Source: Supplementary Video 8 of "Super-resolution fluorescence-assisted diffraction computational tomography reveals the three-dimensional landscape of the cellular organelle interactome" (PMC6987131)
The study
The authors built a dual-mode live-cell microscope that combines label-free 3D optical diffraction tomography (ODT), which maps refractive index, with 2D super-resolution fluorescence (Hessian structured illumination microscopy, SIM). They use fluorescent markers to help interpret structures seen in the label-free images.

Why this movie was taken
It is one of a series in which a live COS-7 cell carrying one fluorescent marker is imaged in both modes. Here the cell expresses H2B-EGFP, a tagged histone that reports chromatin. Left: H2B-EGFP fluorescence (SIM, grey). Middle: ODT; brighter grey means higher refractive index (scale bar labelled Δn, -0.013 to 0.027). Right: overlay, with fluorescence in red on ODT in grey. The clock appears to be min:s; one ODT plus SIM acquisition about every 5 s, up to 05:35. The first frame shows a wide view (scale bar 5 µm), the last an enlarged view (1 µm); where the view changes, and whether the clock restarts there, is not stated.

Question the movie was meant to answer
How do structures in the label-free image compare in position and shape with the H2B-EGFP signal over time?

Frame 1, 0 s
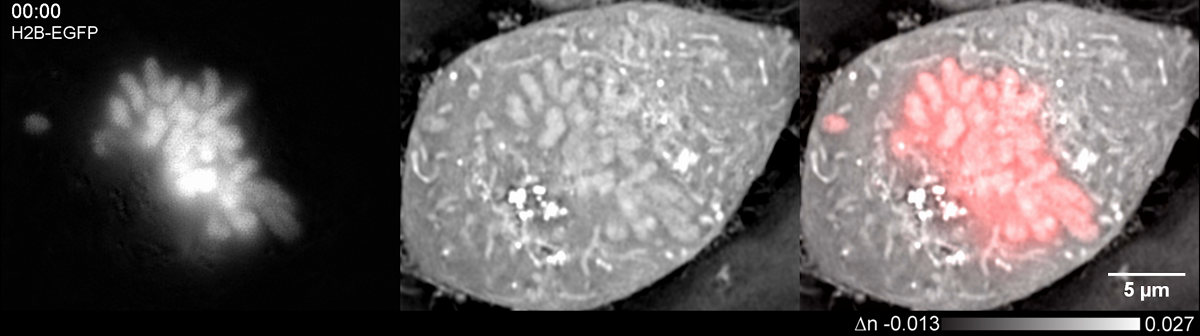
This COS-7 cell, from an SV40-transformed monkey kidney line, is in mitosis. H2B-EGFP is built into nucleosomes and so reports where the DNA is packed. ODT needs no label and reads local dry mass, so it shows the chromosomes together with the organelles around them. In mitosis generally, condensin compacts each chromosome into paired chromatids, the nuclear envelope breaks down, and spindle microtubules capture kinetochores and move the chromosomes toward the cell equator, with the checkpoint delaying anaphase until all are attached. The experiment tests whether refractive index alone can follow these bodies.

Here the chromatin is already condensed into separate rods about 1 µm wide, whose arms splay outward from a crowded elongated mass. No nuclear outline or nucleoli remain, and no sister sets have separated, so prometaphase or an incompletely aligned metaphase fits best. One H2B-positive body lies about 4 µm from the mass, probably an uncongressed chromosome, though a micronucleus is possible. The rods match in both modes but are only slightly denser than the cytoplasm in ODT. The intense central H2B patch has no equally dense ODT counterpart, so it probably reflects stacked or out-of-focus chromosomes. Thread-like organelles, probably mitochondria, and very dense granules, probably lipid droplets, mostly surround the chromosomes. The spindle is unlabelled and not resolved.

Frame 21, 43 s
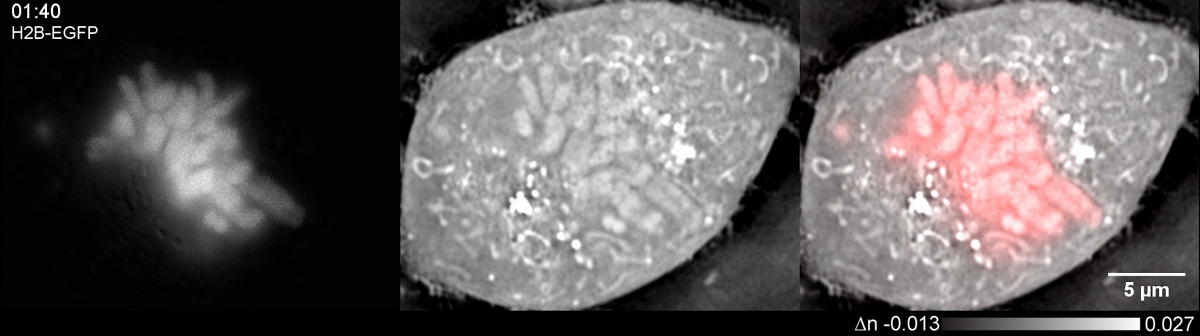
The cell is still holding its chromosomes before anaphase: over 100 s by the movie clock, the sister sets do not separate and the mass keeps its elongated shape. Most arms only shift by a fraction of a micrometre, but at the end opposite the fan a pair of parallel arms swings steadily by about 15°, in both modes, without turning back. A lasting turn suggests a sustained force, perhaps from spindle fibres or cytoplasmic flow, rather than jostling. H2B-EGFP falls to about three quarters of its starting level, yet the rods stay distinct in ODT, so photobleaching is more likely than decondensation.

The isolated H2B-positive body drifts nearly a micrometre closer, narrowing its gap to the mass from about 3.9 to 3.0 µm, and then fades in both modes. Since bleaching cannot erase its refractive index, it probably moved out of focus; it has not visibly joined the others.

The cytoplasm is livelier. Dense granules already sit on two opposite flanks of the chromosomes. On one flank the scattered lumps draw together, first into two and then into one compact clump, while small single granules spread around it. Near the cell's edge a straight thread, probably a mitochondrion, bends into a hook between about 00:15 and 00:35. It can be followed at every 5 s step, so some curls are real bending of one organelle, possibly from mitotic remodelling or light stress.

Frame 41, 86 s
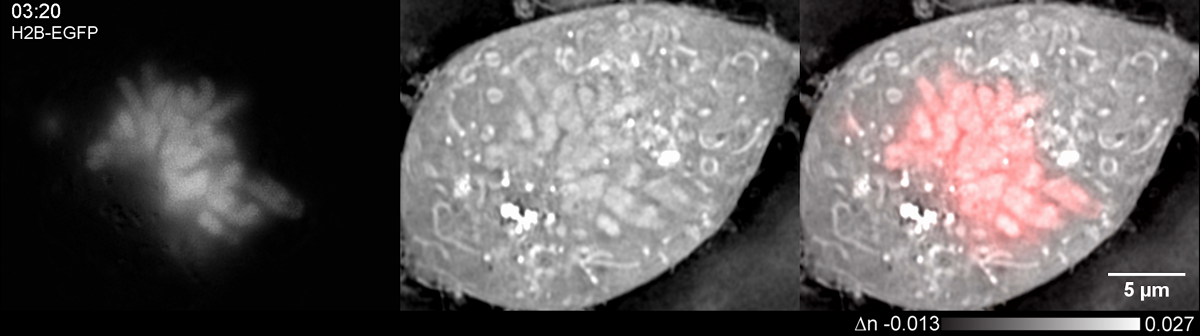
The cell remains in its pre-anaphase hold: for another 100 s by the movie clock, no sister sets part and the chromosome mass keeps its outline. The arm pair at the end opposite the fan keeps turning the same way, by about another 10°, so it is not simply rocking about a balance point. H2B-EGFP continues to dim while most rods remain visible in ODT, again favouring bleaching.

The isolated H2B-positive body becomes sharp in both modes around 02:10 to 02:35, then blurs again, so its earlier fading was movement in depth rather than loss of chromatin. It also keeps approaching, to within about 2.6 µm of the mass at 03:05, its closest position so far, before easing back slightly. From about 02:20 to 03:10 the end of a probable mitochondrion lies against it. The two may be drifting together, or merely touching in projection; the body does not join the mass, and whether it is attached to the spindle remains open.

On one flank the dense granules separate into two lumps and then close into one elongated clump by about 03:10; the clump on the opposite flank changes little. Motor-driven clustering near a spindle pole is a plausible cause; fusion cannot be told from close packing here. Small dark spots in the H2B haze near the granules suggest that they exclude or refract its light, consistent with lipid droplets. Probable mitochondria keep rearranging as curls and rings, mostly outside the chromosome mass.

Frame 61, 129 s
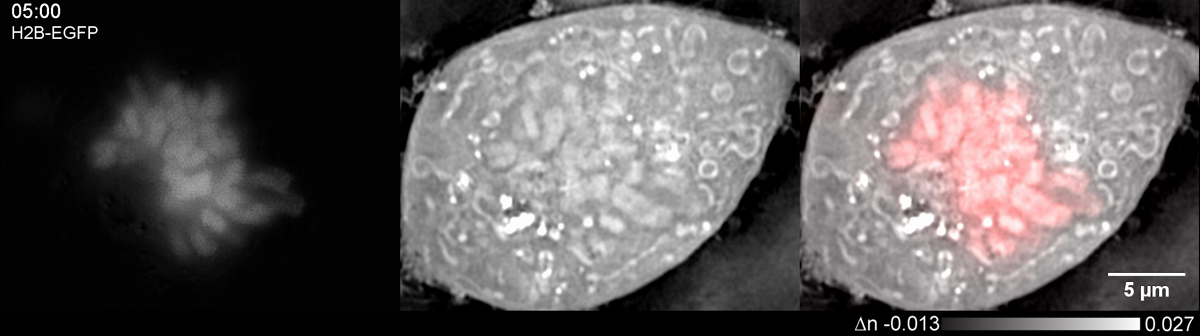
The cell still has not entered anaphase: over another 100 s by the movie clock, no sister sets move apart, so the checkpoint probably remains unsatisfied. The chromosomes do shift within the mass. In the turning arm pair, the upper arm now parts from its neighbour: the two form a fork from about 03:40, and its tip moves roughly a micrometre by 04:10 and farther by 05:00, continuing the same slow turn. Lower arms beside it emerge from the haze while fan arms at the other end lose contrast in ODT. One end entering focus as the other leaves it suggests that the whole mass tilts slightly, perhaps by spindle pulling or cytoplasmic movement.

The isolated H2B-positive body retreats, widening its gap to the mass from about 2.9 to 4.3 µm, and blurs until almost lost. This reverses its earlier approach and weakens the idea of steady congression; a micronucleus or detached chromosome drifting remains possible.

The granules on one flank first pack into a single bar by 03:50 to 04:10, then loosen again, so their gathering is at least partly reversible association rather than fusion. Closed rings about a micrometre wide become more common. The hooked thread near the cell's edge closes into such a ring at about 04:20 to 04:30 and then gapes open again, showing that a probable mitochondrion can curl and uncurl within a minute. Light stress could promote this, although some rings may be vesicles.

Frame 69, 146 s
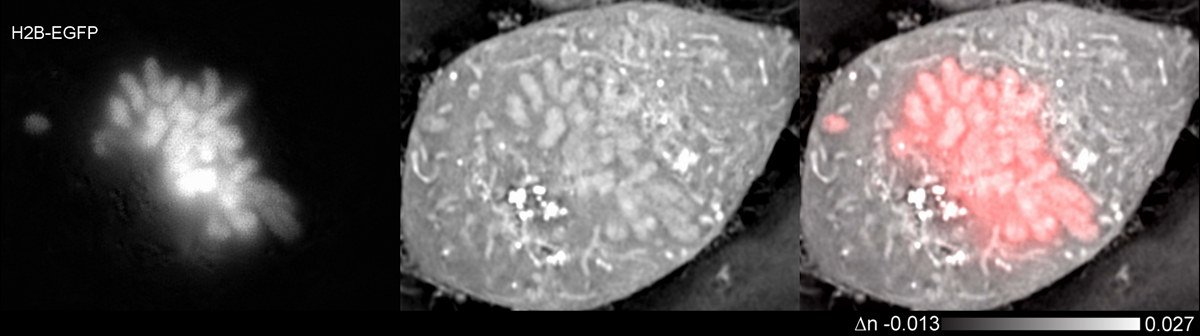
The cell reaches the end of the recording, at 05:35, still without anaphase: the chromosomes stay condensed, and no sister sets part. Most of the change falls in the single step from 05:10 to 05:15, when an arm on one flank appears to lengthen outward, the isolated H2B-positive body faintly returns, and the loosened granules appear as one compact clump. Such simultaneous shifts within 5 s probably reflect a small change in depth more than real movement. Afterwards the chromosomes barely move.

The sudden bright state is not biological recovery. The clock vanishes, and every arm, granule and thread lies exactly where it did at 00:00, so the movie has cut back to its first time point.

Set against 05:35, that view summarises the run: H2B-EGFP has fallen to a little under half while chromosomes remain visible in ODT, supporting photobleaching, and probable mitochondria go from mainly threads to many curls and rings. Light stress could explain the rings and perhaps prolong the hold, since 488 nm light is known to delay chromosome alignment and lengthen mitosis in other cells [PMC10620154], but there is no unilluminated control here.

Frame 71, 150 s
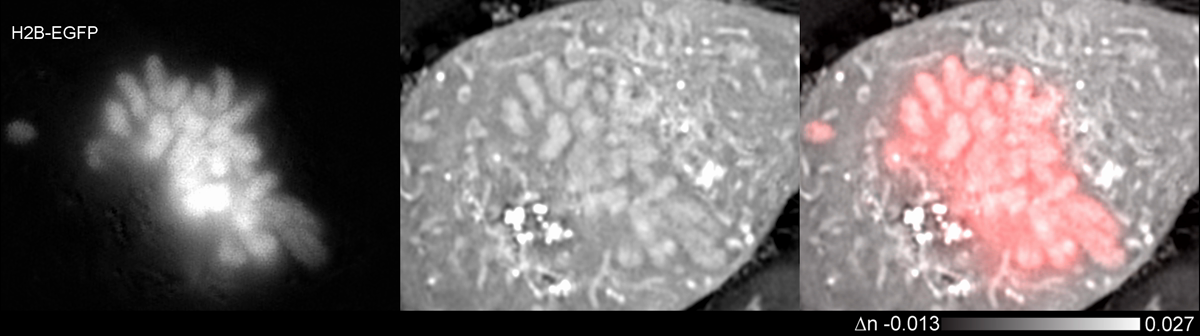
The cell shows no new behaviour here: chromosome arms, the isolated H2B-positive body, dense granules and cell edge all spread apart in proportion, so a still view is being enlarged. The mass is not swelling, and the isolated body is not moving away from it.

The view does clarify how the chromatin is seen. At one end of the mass, individual H2B-positive arms match rods in ODT, and the isolated body also has a modest ODT counterpart, consistent with compact chromatin but not proof that it is a whole chromosome. At the opposite end, neighbouring arms blend in H2B-EGFP, probably through out-of-focus light, while ODT separates them as parallel rods. The far denser granules carry no matching H2B bodies, so refractive index alone does not identify chromatin; shape and the marker are needed.

The cell's smooth, convex margin also fits partial mitotic rounding, in which cortical tension and adhesion loss generally make room for the spindle.

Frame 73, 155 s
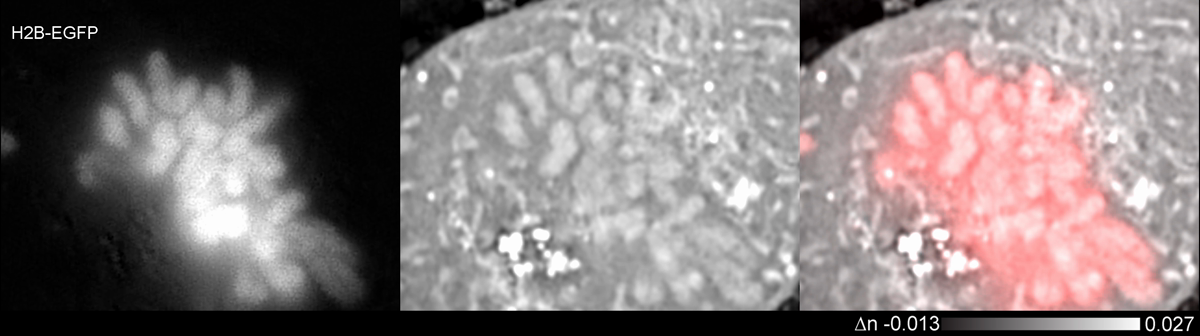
The cell does nothing new here: chromosome arms, granules and cell edge keep their shapes and spread apart in proportion as the still view is enlarged further. The isolated H2B-positive body leaves only because the view crops it; it has not moved away from the chromosomes.

The closer view shows where density alone can and cannot identify chromatin. Where arms fan into fairly uniform cytoplasm, ODT outlines each rod that carries H2B-EGFP. Along the flank facing the smaller granule clump, H2B marks projecting arms, but ODT shows mainly a mesh of small dense bodies, probably organelles beside or overlapping them, which masks the only slightly denser chromosomes. One bent rod in the fan looks two-lobed; this could be paired chromatids or two touching chromosomes, and neither mode resolves which.

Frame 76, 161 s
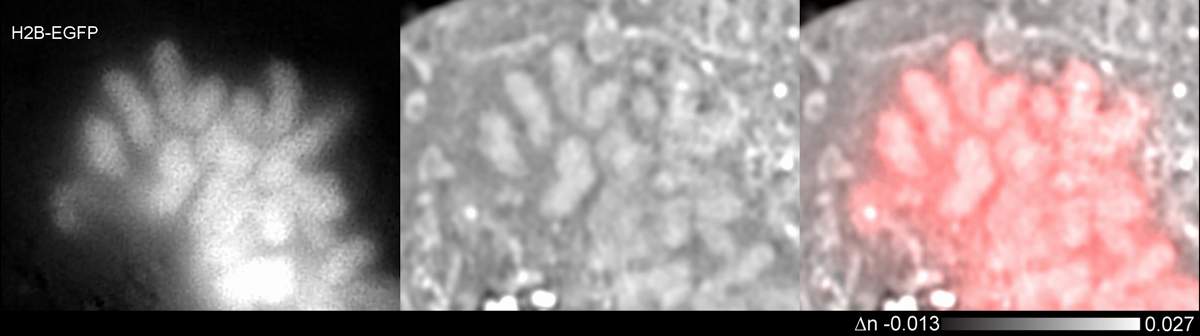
The cell does nothing new: chromosome arms and granules keep their shapes and relative positions while the still view is enlarged further. The lower chromosomes leave only through cropping.

The closer view shows the chromosomes in the fan as separate bodies. Most H2B-positive arms there match an ODT rod, and the gaps between rods have a refractive index close to that of the surrounding cytoplasm. In other mitotic cells, Ki-67 coats chromosomes and keeps them from sticking together, while spindle attachments hold centromeres inward and chromokinesins push arms outward. That probably explains this splay, though neither spindle nor centromeres are marked.

One earlier statement needs qualifying: a small dense granule does overlap a faint H2B-positive body at the edge of the fan. The granule may be a lipid droplet lying above or below a chromosome end, so overlap in this 2D fluorescence view does not show that it contains chromatin.

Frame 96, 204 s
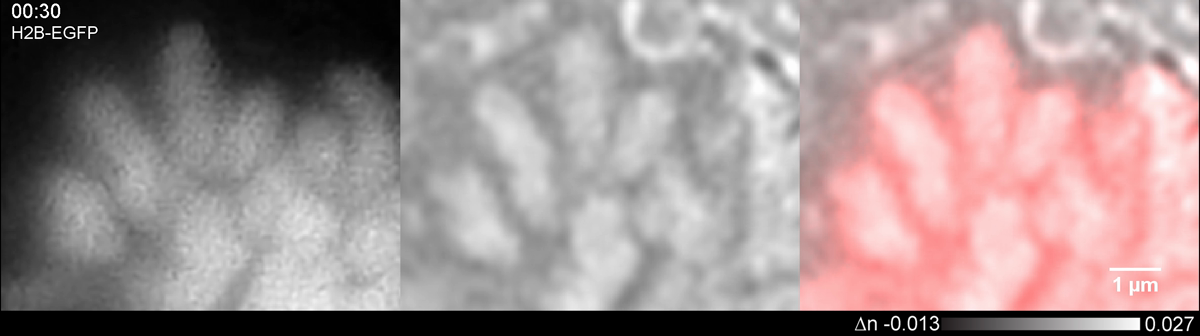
The cell is back in its opening pre-anaphase hold. The restarted clock, at 00:15 and then 00:30, confirms that the recording is replaying enlarged, so this is earlier behaviour seen more closely rather than a later stage. The chromosomes stay condensed and none part. The two leftmost arms of the fan slide a few tenths of a micrometre, tips toward the mass, while the tallest arm's tip scarcely moves. Because H2B-EGFP and ODT agree and the arms do not move equally, chromosomes are probably being tugged or jostled individually, not just carried by whole-cell drift. One rounded body fades in ODT where H2B persists, probably because it left the thinner ODT focal section.

The organelles change faster. Beside the tallest arm's tip, a rounded body that already has a dense rim at 00:00 shows a clearer pale centre by 00:15 and opens into a wider curl by 00:30. The change is continuous from one 5 s view to the next, so it is probably one organelle. A curled mitochondrion unrolling or turning fits best, although a vesicle changing depth cannot be excluded. Rings are therefore present from the start of imaging and are not all produced by it.

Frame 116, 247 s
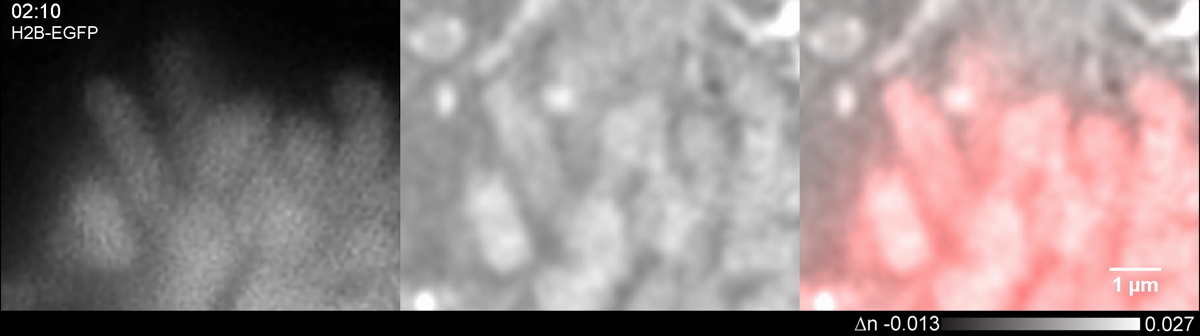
The cell is still holding its condensed chromosomes before anaphase, but the enlarged replay shows neighbouring arms moving differently. From 00:30 to 02:10 the leftmost body moves about 0.2 to 0.4 µm toward the mass and becomes a compact, more upright rod, while the arm beside it lengthens in view and steepens slightly. The tallest arm remains a clear rod until about 01:40, blurs by 01:50, and nearly vanishes in ODT by 02:10, with only faint H2B-EGFP left. It probably tilted or moved out of the thin ODT section, since bleaching affects only H2B. Because the leftmost body stays sharp, focus drift alone is a poor explanation; spindle forces or cytoplasmic flow could be tilting arms individually.

Between 02:00 and 02:10, compact dense bodies appear among the arm tips, perhaps lipid droplets or mitochondria seen end-on, either transported in or entering focus. The open curl beside the tallest arm blurs away at the same time. Beyond the slanted arm, a second cup-shaped curl closes into a ring by 02:10, step by step, while a separate thread slides in beside it. The cup-to-ring change is probably one mitochondrion rolling up.

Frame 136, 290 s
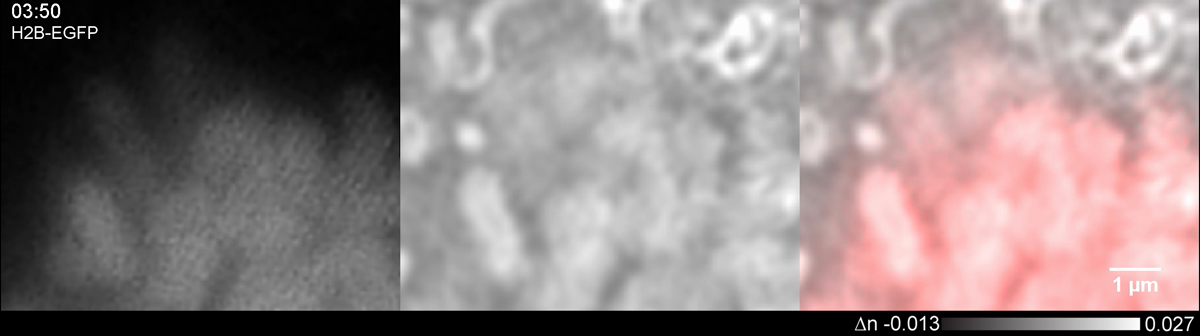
The cell still holds its condensed chromosomes without anaphase, but its fan continues to rearrange in depth. The tallest arm partly returns in H2B-EGFP around 02:45 to 03:00, then fades again, so its earlier disappearance was reversible and not loss of chromatin. In ODT its place is crossed from about 02:20 to 02:55 by a dense thread, probably a mitochondrion, which must not be read as the arm. The slanted arm beside it stays visible as a rod until about 03:15, then vanishes from ODT by 03:35, while H2B-EGFP still shows it, dimmer and blurred. Bleaching cannot explain the ODT loss, so this arm probably tilted or moved out of the thin ODT section but not out of the thicker layer that the fluorescence collects. The leftmost rod stays sharp and nearly in place, again arguing against simple focus drift. Spindle forces acting on individual chromosomes could do this, as could jostling by cytoplasmic flow.

Just outside the arm tips, the long threads visible until about 02:55 give way to thick curls and closed rings by 03:00 to 03:50. Curling of mitochondria is plausible, perhaps promoted by light stress, but other organelles moving into focus could contribute. They stay mostly outside the chromosome mass.

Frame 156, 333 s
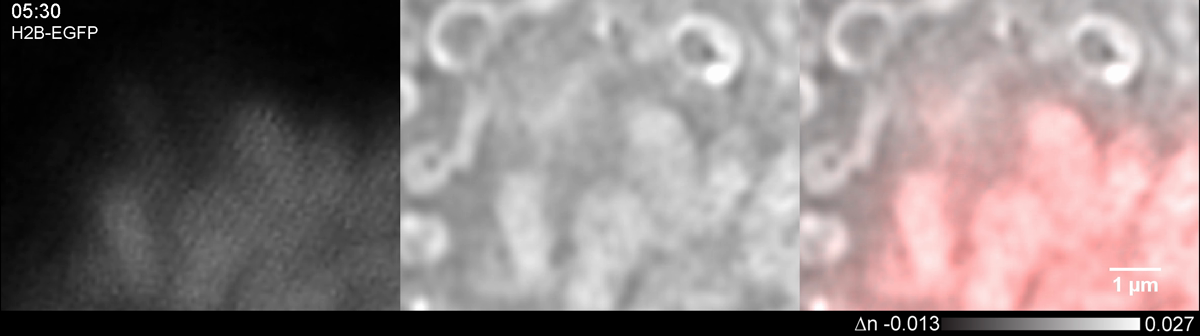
The cell ends the replay still in its pre-anaphase hold, with chromosomes condensed and no sister sets parting. The leftmost rod stays distinct, slides roughly half a micrometre toward the mass and becomes more upright. The slanted arm remains outlined in H2B-EGFP, faint but at its old angle, yet has no rod in ODT. A streak that brightens there in ODT at 04:45 to 04:55 runs across the arm at a different angle, so it is probably an organelle and not the returning chromosome. By 05:15 the rounded arm at the centre of the fan stands out more clearly in ODT while H2B-EGFP keeps dimming. A small depth shift or tilting is likelier than fresh condensation.

The organelles change more. Just outside the fan, a U-shaped thread rounds into a ring between about 04:10 and 04:30, blurs, and is seen as a ring with a tail from 05:00. Beside the leftmost rod, a compact spot at 04:40 gives way to a short rod at 04:55, a longer one at 05:15, and a thread ending in a ring at 05:30. If this is one organelle, a mitochondrion probably turned from end-on to lying flat, then curled. These steps strengthen the curling idea, although overlap remains possible, and they show that some compact bodies near the arm tips may be mitochondria seen end-on.

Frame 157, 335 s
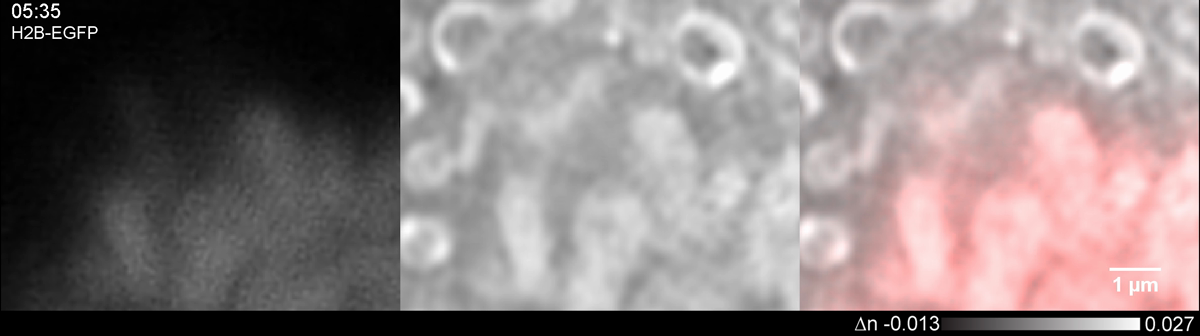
The cell ends the recording still in its pre-anaphase hold. In the last 5 s by the movie clock the chromosomes stay condensed and nearly in place, with no sister sets parting. The slanted arm persists only as faint H2B-EGFP; the clearer streak that crosses it in ODT does not share its angle and is probably a thread-like organelle, so it says nothing about chromosome compaction.

The organelles shift faster even over this single step. The thread and its ring stay next to each other, but the ring's pale centre blurs, while the other ring just below keeps its form. Such quick changes fit small bodies turning or moving through the thin ODT section, so some of the rings may reflect orientation and not new curling.

Overall, ODT still follows in-focus chromosomes after H2B-EGFP has lost more than half its signal, but the marker was needed to say which bodies are chromatin and to keep sight of arms that left the ODT section. Whether the hold is normal or light-induced remains open.

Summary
In mitosis generally, compacted chromosomes attach to spindle microtubules, and the checkpoint delays anaphase until attachment is complete. This COS-7 cell appears to be in prometaphase or an incompletely aligned metaphase: its chromosomes are already separate rods at 00:00, and no sister sets part by 05:35. Five and a half minutes is too short to call this an arrest, but a second H2B-EGFP COS-7 cell from the same study also kept condensed, unseparated chromosomes for 83 min. Light is one possible cause: 488 nm exposure delays alignment and prolongs mitosis in other cells [PMC10620154].

The chromosome mass stays in place while individual arms shift, tilt or leave focus. At the end opposite the fan, a pair of arms turns steadily in one direction, by about 25° by 03:15, and then splits into a fork as the upper arm swings on. In the enlarged replay of the same interval the tallest fan arm nearly vanishes from ODT by 02:10, and partly returns in H2B-EGFP around 02:45 to 03:00; the slanted arm leaves ODT by 03:35. As the fan loses contrast in ODT, arms at the other end gain it, so a slight tilt of the whole mass may add to individual movements. Spindle forces or cytoplasmic flow could cause both. H2B-EGFP falls to about 44% of its start while in-focus rods persist in ODT, so bleaching is likelier than decondensation. Dense granules, probably lipid droplets, repeatedly cluster and loosen on one flank. Probable mitochondria go from mainly threads to many curls and rings by 05:00.

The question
The movie answers this partly. Where chromosomes are well separated and in focus, H2B-EGFP and ODT agree in position, shape and movement: fan arms match rods at 00:00, and the leftmost rod and central rounded arm still match at 05:35, despite bleaching. Agreement fails in the crowded centre, where the intense H2B patch at 00:00 has no equally dense ODT counterpart, probably because SIM collects out-of-focus light from stacked chromosomes. It also fails for tilted arms: the tallest arm at 02:10 and the slanted arm after 03:35 keep faint H2B with no clear ODT rod, and late ODT streaks in their place are probably organelles. The densest ODT bodies are granules, so density alone does not identify chromatin. In sister recordings of this study, such threads match MitoTracker and such granules match LipidSpot, which supports the identities used here. Agreement between modes was judged by eye, not measured.

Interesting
1. Thread-like organelles largely give way to rings about a micrometre wide between 00:00 and 05:00. One can be followed at every 5 s step: a straight thread bends into a hook by 00:35, closes into a ring around 04:25, and gapes open again. I am fairly sure that some threads curl, and that this can reverse; some rings were present from the start and others may be vesicles or changes of orientation. Cause is open: mitosis, or light stress, which rounds dye-stained mitochondria into hollow bodies in other cells [PMC8161535]. Test with a mitochondrial marker and membrane-potential dye, varying light dose, with ODT-only controls.

2. An H2B-positive body starts about 3.9 µm from the mass, approaches to about 2.6 µm at 03:05 with a probable mitochondrion lying against it, then retreats to about 4.3 µm by 04:45 without joining. It could be an uncongressed chromosome or a micronucleus; I cannot choose between them. Test with kinetochore, lamin and tubulin markers, 3D imaging, and follow-up through anaphase.

3. Neighbouring arms move independently: the leftmost rod stays sharp while the tallest and then the slanted arm fade from ODT, and the arm pair at the other end turns steadily instead of rocking. Spindle forces, perhaps including chromokinesins, could tilt them individually. I am moderately sure of the independence, not of the cause. Test with volumetric tracking, tubulin labelling, and microtubule or chromokinesin inhibition.

